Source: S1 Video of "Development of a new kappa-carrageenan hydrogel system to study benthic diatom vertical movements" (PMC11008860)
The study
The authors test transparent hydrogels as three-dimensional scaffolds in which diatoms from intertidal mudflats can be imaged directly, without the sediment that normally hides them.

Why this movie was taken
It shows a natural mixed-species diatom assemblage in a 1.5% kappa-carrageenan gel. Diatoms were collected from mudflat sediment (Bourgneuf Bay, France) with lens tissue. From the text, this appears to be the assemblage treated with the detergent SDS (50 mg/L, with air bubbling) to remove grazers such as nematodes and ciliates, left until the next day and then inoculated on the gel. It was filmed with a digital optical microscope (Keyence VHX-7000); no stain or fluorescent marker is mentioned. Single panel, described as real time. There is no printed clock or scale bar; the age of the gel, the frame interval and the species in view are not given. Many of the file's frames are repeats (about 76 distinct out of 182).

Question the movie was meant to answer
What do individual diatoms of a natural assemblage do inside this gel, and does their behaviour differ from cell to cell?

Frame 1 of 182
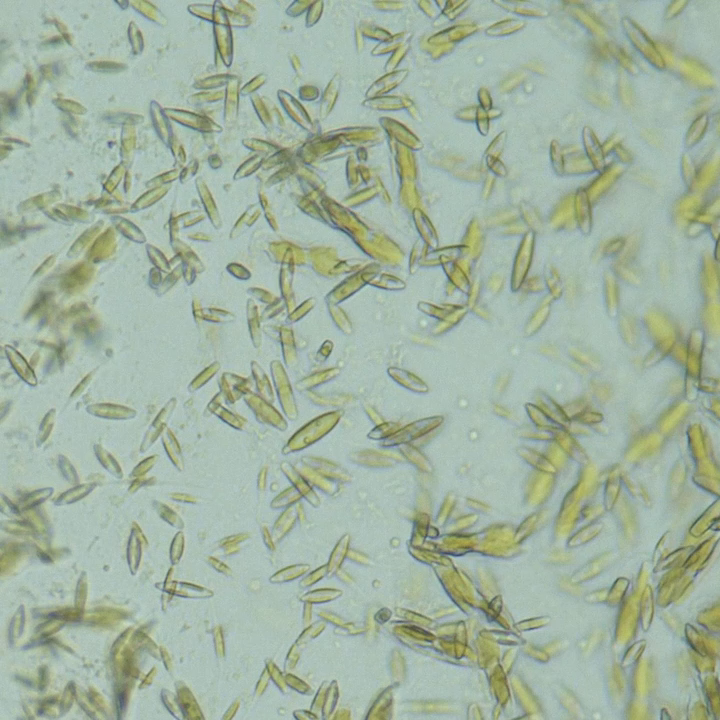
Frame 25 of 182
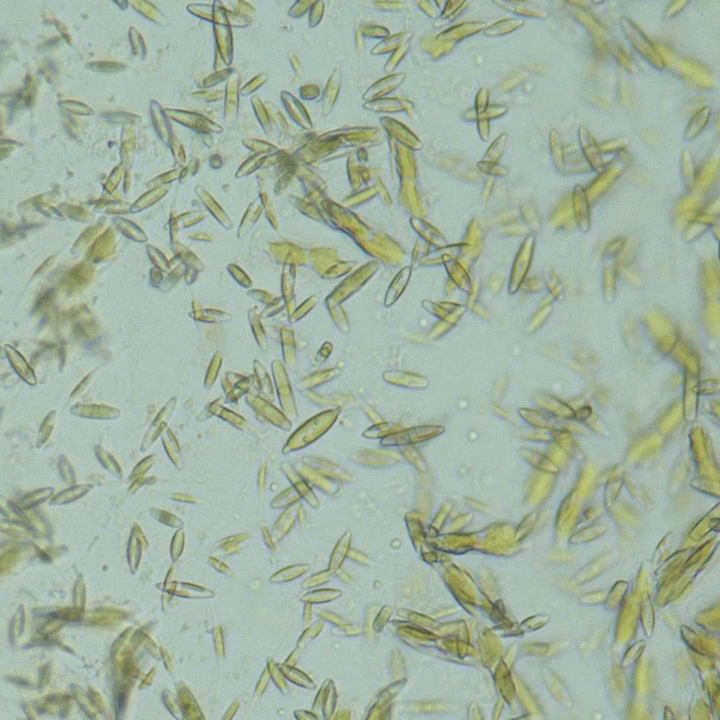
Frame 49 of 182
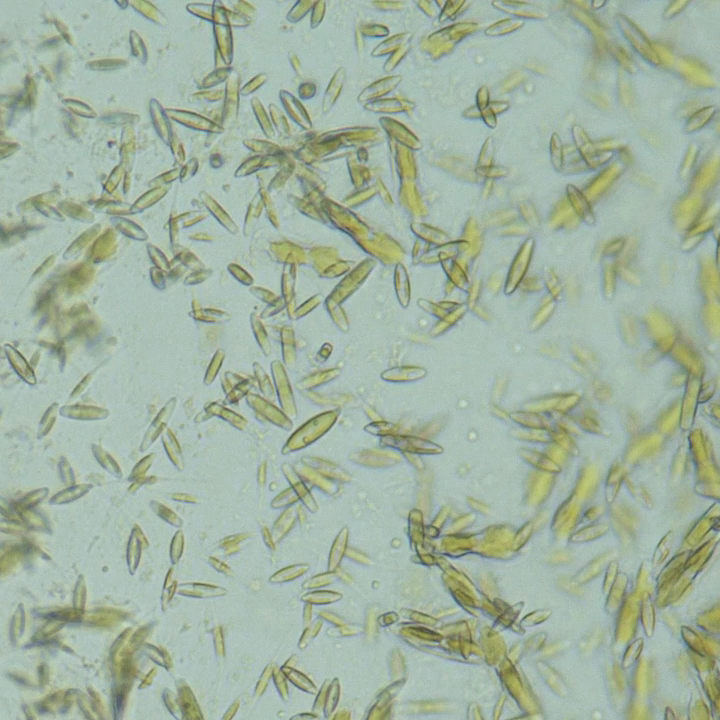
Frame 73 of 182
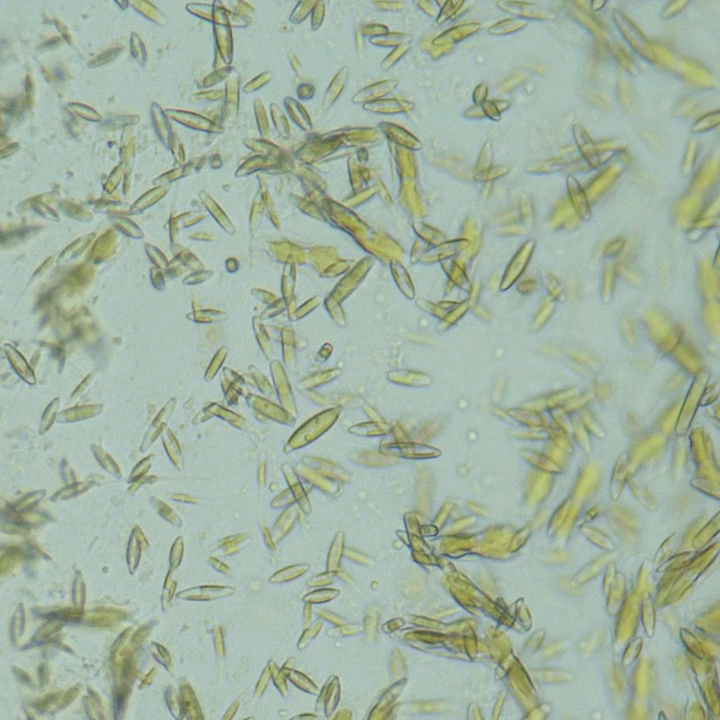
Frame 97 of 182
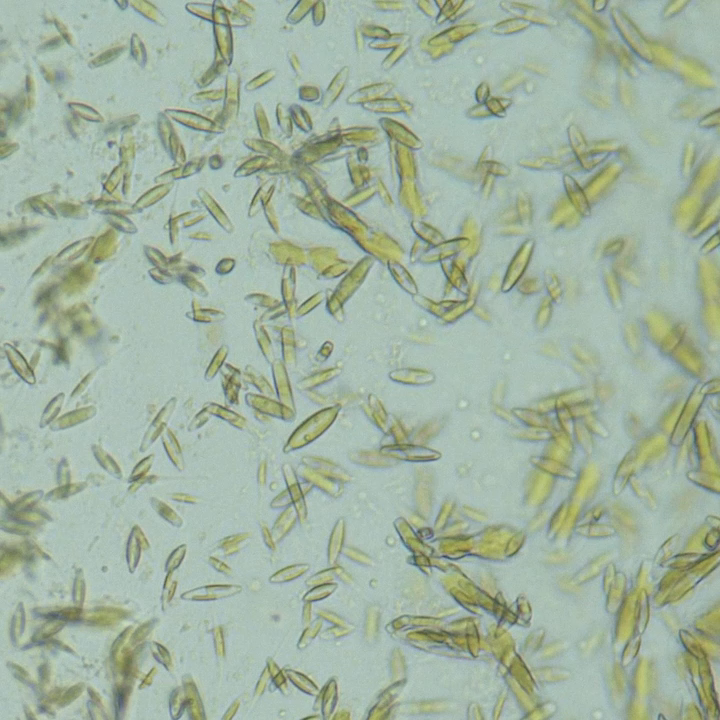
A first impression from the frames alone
A cell appears to change heading by about a right angle by tipping over through end-on. Seen: a pale cell lies roughly horizontal beside the bundle (frames 26-31). In its place there is a small dark round profile at frame 37, then an upright oval at frames 42-47, while the bundle stays put. Note 2 recorded an end-on passage on the right, but not that the cell may come down on a new heading. Established: on flat surfaces raphid diatoms change heading by planar turning, pivoting or reversal. Inference: in a 3D scaffold, upending could be a turning manoeuvre and not only preparation for vertical travel. Cell identity between the sampled frames is likely but not certain.

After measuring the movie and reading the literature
Diatom tips onto end, lands facing another way
In a clear gel, one small alga swung up until it was seen end-on and settled about 75 degrees from its old direction, but it then stayed where it was and later swung most of the way back and up again, so this is probably ordinary pivoting about one held end rather than a shown way of turning to travel.

Pennate diatoms are rigid, so one that shortens to a disc and lengthens again has stood on end. The first reader thought a small cell did this and came down about a right angle from its old direction. The pixels bear that out. Through every distinct frame the flat cell becomes a 12 px round profile in one step (34 to 37), then an oval of 20, 26 and 30 px. Its axis goes from 7 to about 80 deg, undefined at the end-on frame, and contrast on the left vanishes as contrast above appears. Drift is negligible. Identity rests on that single step.

The reading as a turning manoeuvre failed the test it most needs. A turn should be followed by travel. The focal cell's upper tip stayed within 1.3 px for frames 49-94. It then swung most of the way back and up again by oblique views. Cell A, isolated, changed from about 137 to about 40 deg through a near-round view, and it too stayed parked. So 0 of 2 cells glided off.

Nor is a new heading a regular result. Of 3 cells measurable before and after, 2 ended on a new heading and 1 on its old one. That rejects the stated refutation that tipped cells always return, but no more. In cell A about half of the turn came before the end-on view: only about 44 deg lies around it. A census of 21 isolated tracked objects found 3 passing near end-on, one without a usable earlier heading.

The best reading is pivoting about one held end, with the free end leaving the image plane. It is imperfect: the inner end rises roughly 5-7 px and is partly hidden. Passive pushing could contribute to the first swing, since the touching neighbour was tipping too.

The source paper, in the passages read and Figs 2, 3 and 4, does not describe this. The nearest paper, PMC11962607, reports pivoting about one end, including reorientation in a transparent 3D bed, and out-of-plane tilting. PMC10864569 names vertical pivoting; PMC13056149 links tipping up to path curvature. What remains new is a before-and-after heading for three cells in one gel movie. Seen: pose changes, the reversal, no travel. Untested: adhesion, active drive, function.

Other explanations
1. UPENDING AS A DISTINCT TURNING MANOEUVRE FOR TRAVEL. About 6%. The needed test, gliding along the new axis, came out against it in both cells that changed heading (0 of 2). Cell B near (308,92) goes from near 0 deg through near-round (20 x 18 px, 39-73) back to 175-180 deg: same heading (9 to 175 deg). The focal cell also makes the same change without going fully end-on. For it: 2 of 3 measured cells came down on a new heading.
2. PASSIVE DISPLACEMENT by a neighbour or by unseen gel strands. About 18%. For: the touching blunt cell tips flatter during frames 1-49, and the inner pole shifts. Against: that neighbour changes little during the later swings, and cell A has nothing visible touching it.
3. TWO DIFFERENT CELLS swapping in one step. About 5%. Against: antiphase occupancy, and the same two poses are joined frame by frame at 97-116.
4. FOCUS, DRIFT OR REPEATED FRAMES. About 1%. Measured and excluded.

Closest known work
Nearest: PMC11962607 (opened, passages). Same: a Pivot is a partly adhered cell rotating about its trailing end; in transparent 3D cryolite, Seminavis "used pivots and reversals to reorient themselves"; out-of-plane tilting noted, strongest in Cylindrotheca and Nitzschia. Differs: mineral grains, one species in 3D, and no heading before and after an end-on view in the passages read. What is left as new is only that small measurement, in a gel.

PMC10864569 (opened, passages). Same: "horizontal rotation and vertical pivoting" listed as known movements. Differs: no gel, no heading change in the passages read; the original works it cites were not opened.

PMC13056149 (opened, passages). Same: a cell pivots up onto one raphe branch, linked to path curvature. Differs: slight tilt on flat glass.

PMC12783169 (opened, passages): phototaxis of natural microphytobenthos; nothing on tipping found.

PMC11008860: source paper, above.

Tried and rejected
CENSUS: 21 isolated objects tracked for at least 25 distinct frames. 3 of 21 passed near end-on: cell A (new heading), cell B (9 to 175 deg, same heading) and one at (693,712) with no usable heading before. The other 18 did not meet the end-on criterion. The census covers only isolated objects (18-29 per sampled frame), misses crowded cells including the focal one, and short tracks, so it gives no frequency for the assemblage.

Cell B later turns from 11 deg (130) to about 55 deg (164) with a minimum length of 22 px; its segmentation sometimes merges with a neighbour, for example frames 10-15 and 63-68.

The (302,125) cell appears by eye to go from steep diagonal through a ring-like view to near-horizontal, but with a jump at 140-142; the (382,622) cell jumps at 41-44. Both are left out of the 2 of 3 count.

The upper tensor window is contaminated by another diatom when the cell is absent, so only the lower window is quoted. The same measure detects the visible return swing (positive control). The focal cell was not segmented automatically because it touches its neighbour.

